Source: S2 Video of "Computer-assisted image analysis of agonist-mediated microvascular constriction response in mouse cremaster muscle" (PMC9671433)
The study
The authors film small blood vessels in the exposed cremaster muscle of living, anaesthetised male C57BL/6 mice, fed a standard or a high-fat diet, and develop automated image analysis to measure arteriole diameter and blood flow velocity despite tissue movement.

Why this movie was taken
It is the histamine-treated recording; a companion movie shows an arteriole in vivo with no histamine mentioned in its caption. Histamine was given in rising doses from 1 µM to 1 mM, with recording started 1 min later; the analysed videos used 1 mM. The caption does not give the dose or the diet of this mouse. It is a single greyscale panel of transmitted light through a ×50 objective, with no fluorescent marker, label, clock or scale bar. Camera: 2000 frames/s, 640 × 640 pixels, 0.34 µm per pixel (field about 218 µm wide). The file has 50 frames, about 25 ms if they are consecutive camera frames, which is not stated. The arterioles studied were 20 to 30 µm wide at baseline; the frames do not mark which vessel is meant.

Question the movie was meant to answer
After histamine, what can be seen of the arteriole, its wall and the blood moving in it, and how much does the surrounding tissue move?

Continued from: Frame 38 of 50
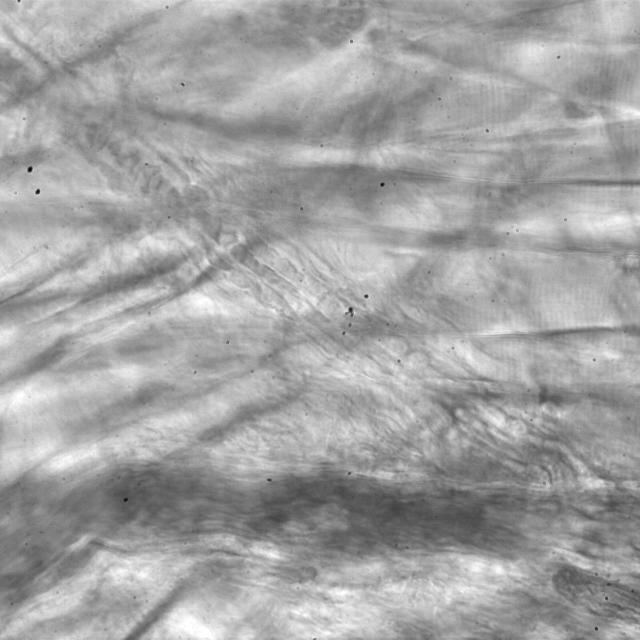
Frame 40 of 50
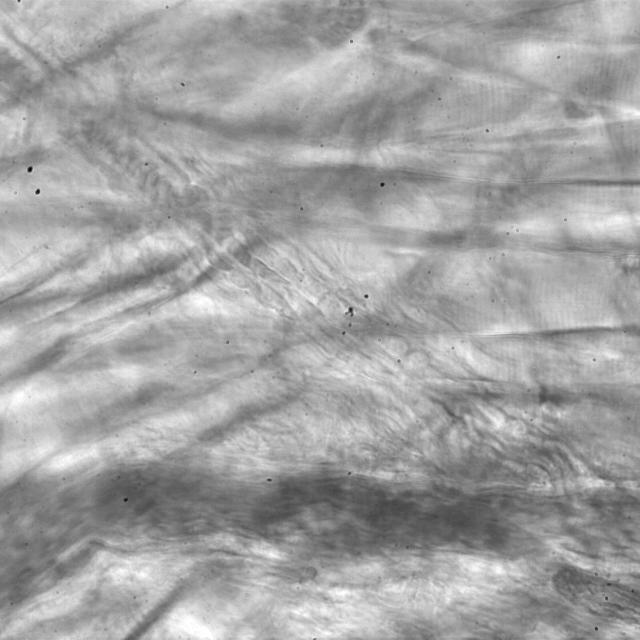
Packed red cells again darken the tail of the dense stretch in the broad vessel even as blood there keeps flowing left. At mid-lumen the right-hand end now lies roughly 5 µm back to the right, while cell texture throughout the vessel keeps moving left. Flow has therefore not reversed; fresh cells arriving from upstream darken as they enter this part of the vessel. The end of the stretch is renewed in the same place, so its position gives no velocity, and a fixed cause such as a deeper lumen or overlying tissue is likely.

In the oblique branch, the tight nest of arcs opens into broader curves, while the forked knot at the side branch draws into a short oblique line and edges a few micrometres on, as sheared cells would. Midway up, the pale gap moves on by about 4 µm, with a rounded red cell close behind it. The pale oval and two rounded outlines stay put.

Striations and vessel margins again show no measurable shift.

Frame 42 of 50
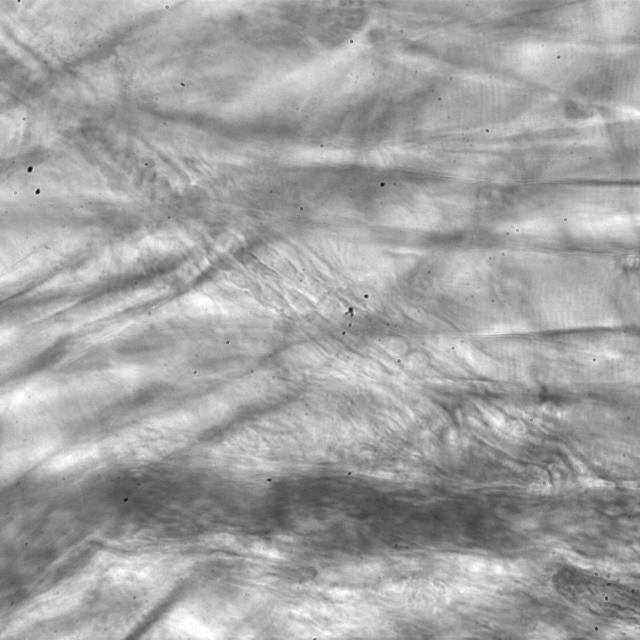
Red cells in the oblique branch draw out from the bend beside the broad vessel. The broad nest of arcs thins in order to two or three bold curves, whose upper ends lengthen into smooth lines running up the branch. This again fits cells being bent at the branch mouth and then sheared. At the side branch, the short oblique line forks and folds into a small V within two frames, so cells there deform before moving on along one path or the other. Midway up, the pale gap has travelled farther up the narrow lumen, slower than when it entered, with single red cells in line behind it. The pale oval and the two rounded outlines keep their places in the wall.

In the broad vessel, cells and plasma keep mixing. The pale pocket in the dense stretch loses its definition and smears toward the lower wall, while the stretch's right-hand end softens without moving left, too little change for a velocity.

Striations and vessel margins show no measurable shift, so neither tissue motion nor a calibre change is evident.

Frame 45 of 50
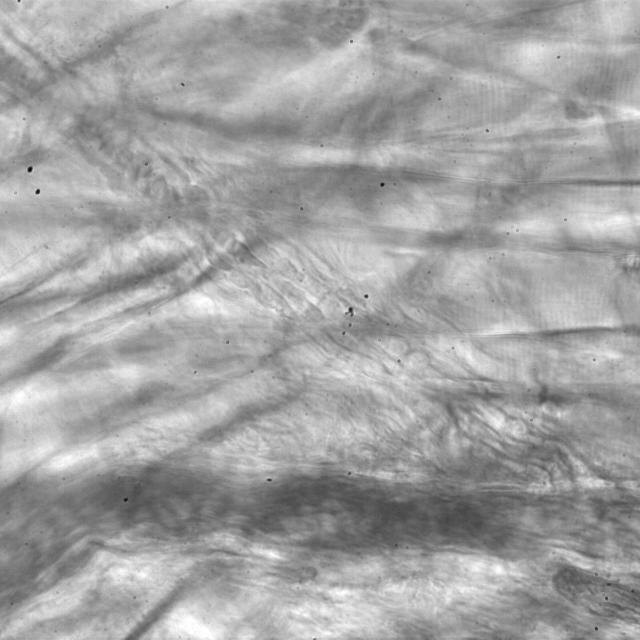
Red cells are still being bent where the oblique branch leaves the broad vessel, but the bold curves there now break into several thinner lines running up the branch rather than gathering into a new nest. At the side branch, the small V closes around a pale loop, blurs, then returns as a short oblique line at nearly the same place. The place is fixed but the cells are not: successive cells are probably deformed where the lumen divides. Midway up, the pale gap moves on between the fixed lumen edges, followed by rounded red cells in single file. Far up, scalloped, cell-sized outlines sharpen again.

In the broad vessel, cell texture keeps moving left by about 2 to 3 µm per frame, pale patches re-form inside the dense stretch, and the stretch's two ends stay in place. Red cells therefore pass through it without carrying its shading with them.

The pale oval, striations and vessel margins show no measurable shift.

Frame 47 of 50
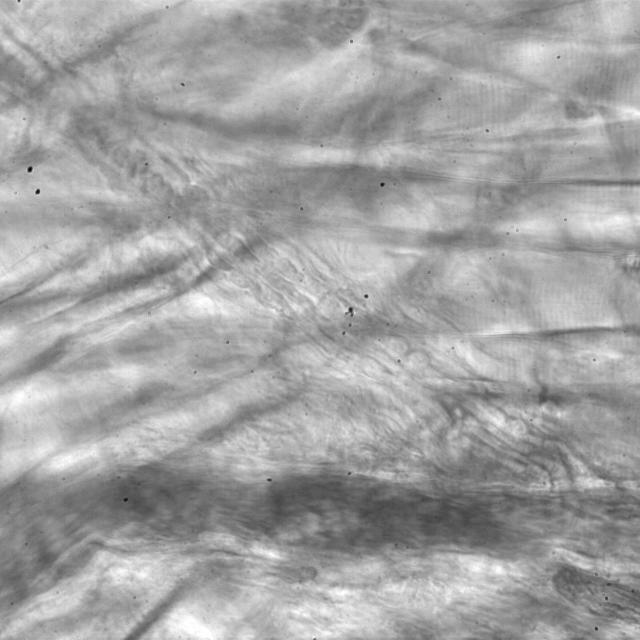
Red cells in the oblique branch are again being drawn out after bending. The thinner lines beside the broad vessel lengthen in order into smooth, nearly parallel curves that run up the branch and keep their sharp turn at the vessel's upper margin. At the side branch, the short oblique line darkens, then folds into a small V around a pale spot. This return at the same place supports successive cells being deformed where the lumen divides rather than one object travelling past. Midway up, the pale gap has slid about 4 µm farther, with red cells in line behind it. The pale oval and two rounded outlines beside the lumen stay put.

In the broad vessel, the mid-lumen tail of the dense stretch slips left by a few micrometres with its cells, while the stretch's left end and its average right-hand position do not change. The pale pocket contracts toward the lower wall, probably as cells enter the plasma.

Striations and vessel margins show no measurable shift or calibre change.

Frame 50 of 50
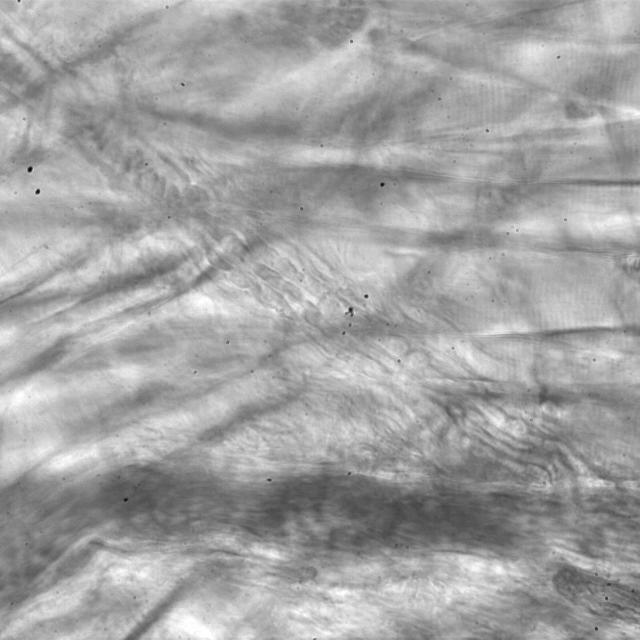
Red cells bend once more where the oblique branch leaves the broad vessel: the smooth curves thicken, then a small nest of close arcs gathers at the sharp turn. At the side branch, the small V passes through a pale ring to a dark knot at the same place, again suggesting deformation where the lumen divides. Midway up, an elongated red cell becomes distinct behind the pale gap. In the broad vessel, streaks and clumps stream left while the dense stretch keeps its place.

Striations, margins and the pale oval show no measurable shift, so the tissue stayed still throughout the recording. Flow was leftward in the broad vessel and up the branch, at about 5 to 6 mm/s and 1.5 to 6 mm/s if frames are consecutive. The lumen edges of the branch are visible midway; the broad vessel's wall is not resolved. Blood divides where they join, so this is probably an arteriole feeding a branch. Against the companion recording the branch lumen is about a third as wide and the broad vessel about two-thirds. The vessels were therefore narrowed, not dilated, after histamine; only a continuous recording could show the drug caused it.

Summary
In living cremaster muscle, smooth-muscle tone sets arteriole width and flow, and plasma carries deformable red cells through the lumen. If the 50 frames are consecutive, this movie covers about 25 ms, long enough for flow but not for a change in tone. Red cells in the broad lower vessel, about 27 µm wide, streamed leftward throughout at about 5 to 6 mm/s, faster at mid-lumen than at the walls. Its dense stretch stayed in place while cells passed through it, including a dark transverse band carried left in frames 27 to 33 (13 to 16 ms). Plasma-rich pockets formed and were sheared away within a few frames (compact at frame 20, smeared by frame 22). The oblique strip is a branch: red cells turned into it from the broad vessel, bent into arcs at its mouth and moved up it. They travelled at 3 to 6 mm/s where its lumen is 7 to 10 µm wide and about 1.5 mm/s where it widens to 12 to 14 µm. From about frame 25 to the end, a plasma gap moved up its narrow middle. Striated fibres and vessel margins held still.

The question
The movie answers most of it. Blood divides between the broad vessel and the oblique branch in the direction of flow, so this is probably an arteriole and its branch. Flow is clear and steady in both. Two fixed lines bound the branch's narrow lumen midway, with probably narrowed, folded wall outside them; the broad vessel's wall is blurred. Tissue shifted by less than 0.05 µm, although slower movement, such as breathing, could be missed. This movie has no baseline of its own, but the companion recording of the same field, with no histamine mentioned, shows the branch about 25 µm wide and the broad vessel about 43 µm. After histamine the vessels are therefore narrower, not wider. The caption gives neither dose nor diet, so the cause and its generality remain open.

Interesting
1. The branch lumen is about a third of its width in the companion recording. In mouse ear, histamine dilates arteries through H1 receptors and nitric oxide (PMC4497677), but H1 receptors mediate constriction in human umbilical vein (PMC10262558). A high dose may have acted directly on smooth muscle here. I am confident of the narrowing, less so of its cause. Filming one vessel continuously through vehicle, rising doses and H1 blockade would test it.

2. Red cells kept forming a wedge, V or knot at one spot in the branch (for example frames 9, 29, 40 and 47), where a short side branch leaves and cells also flow down it. They may linger at the dividing wall, as red cells do at other bifurcations (PMC13351919). Confidence is moderate. Following sparsely labelled red cells through the fork would decide.

3. A pale gap, 10 to 14 µm long, travelled intact up the branch, slowing from about 7 to 3.6 mm/s. It is probably plasma left by uneven sharing of cells at a fork; a white cell is less likely but not excluded. Confidence is low. A plasma tracer with a leukocyte (CD45) label would distinguish them.

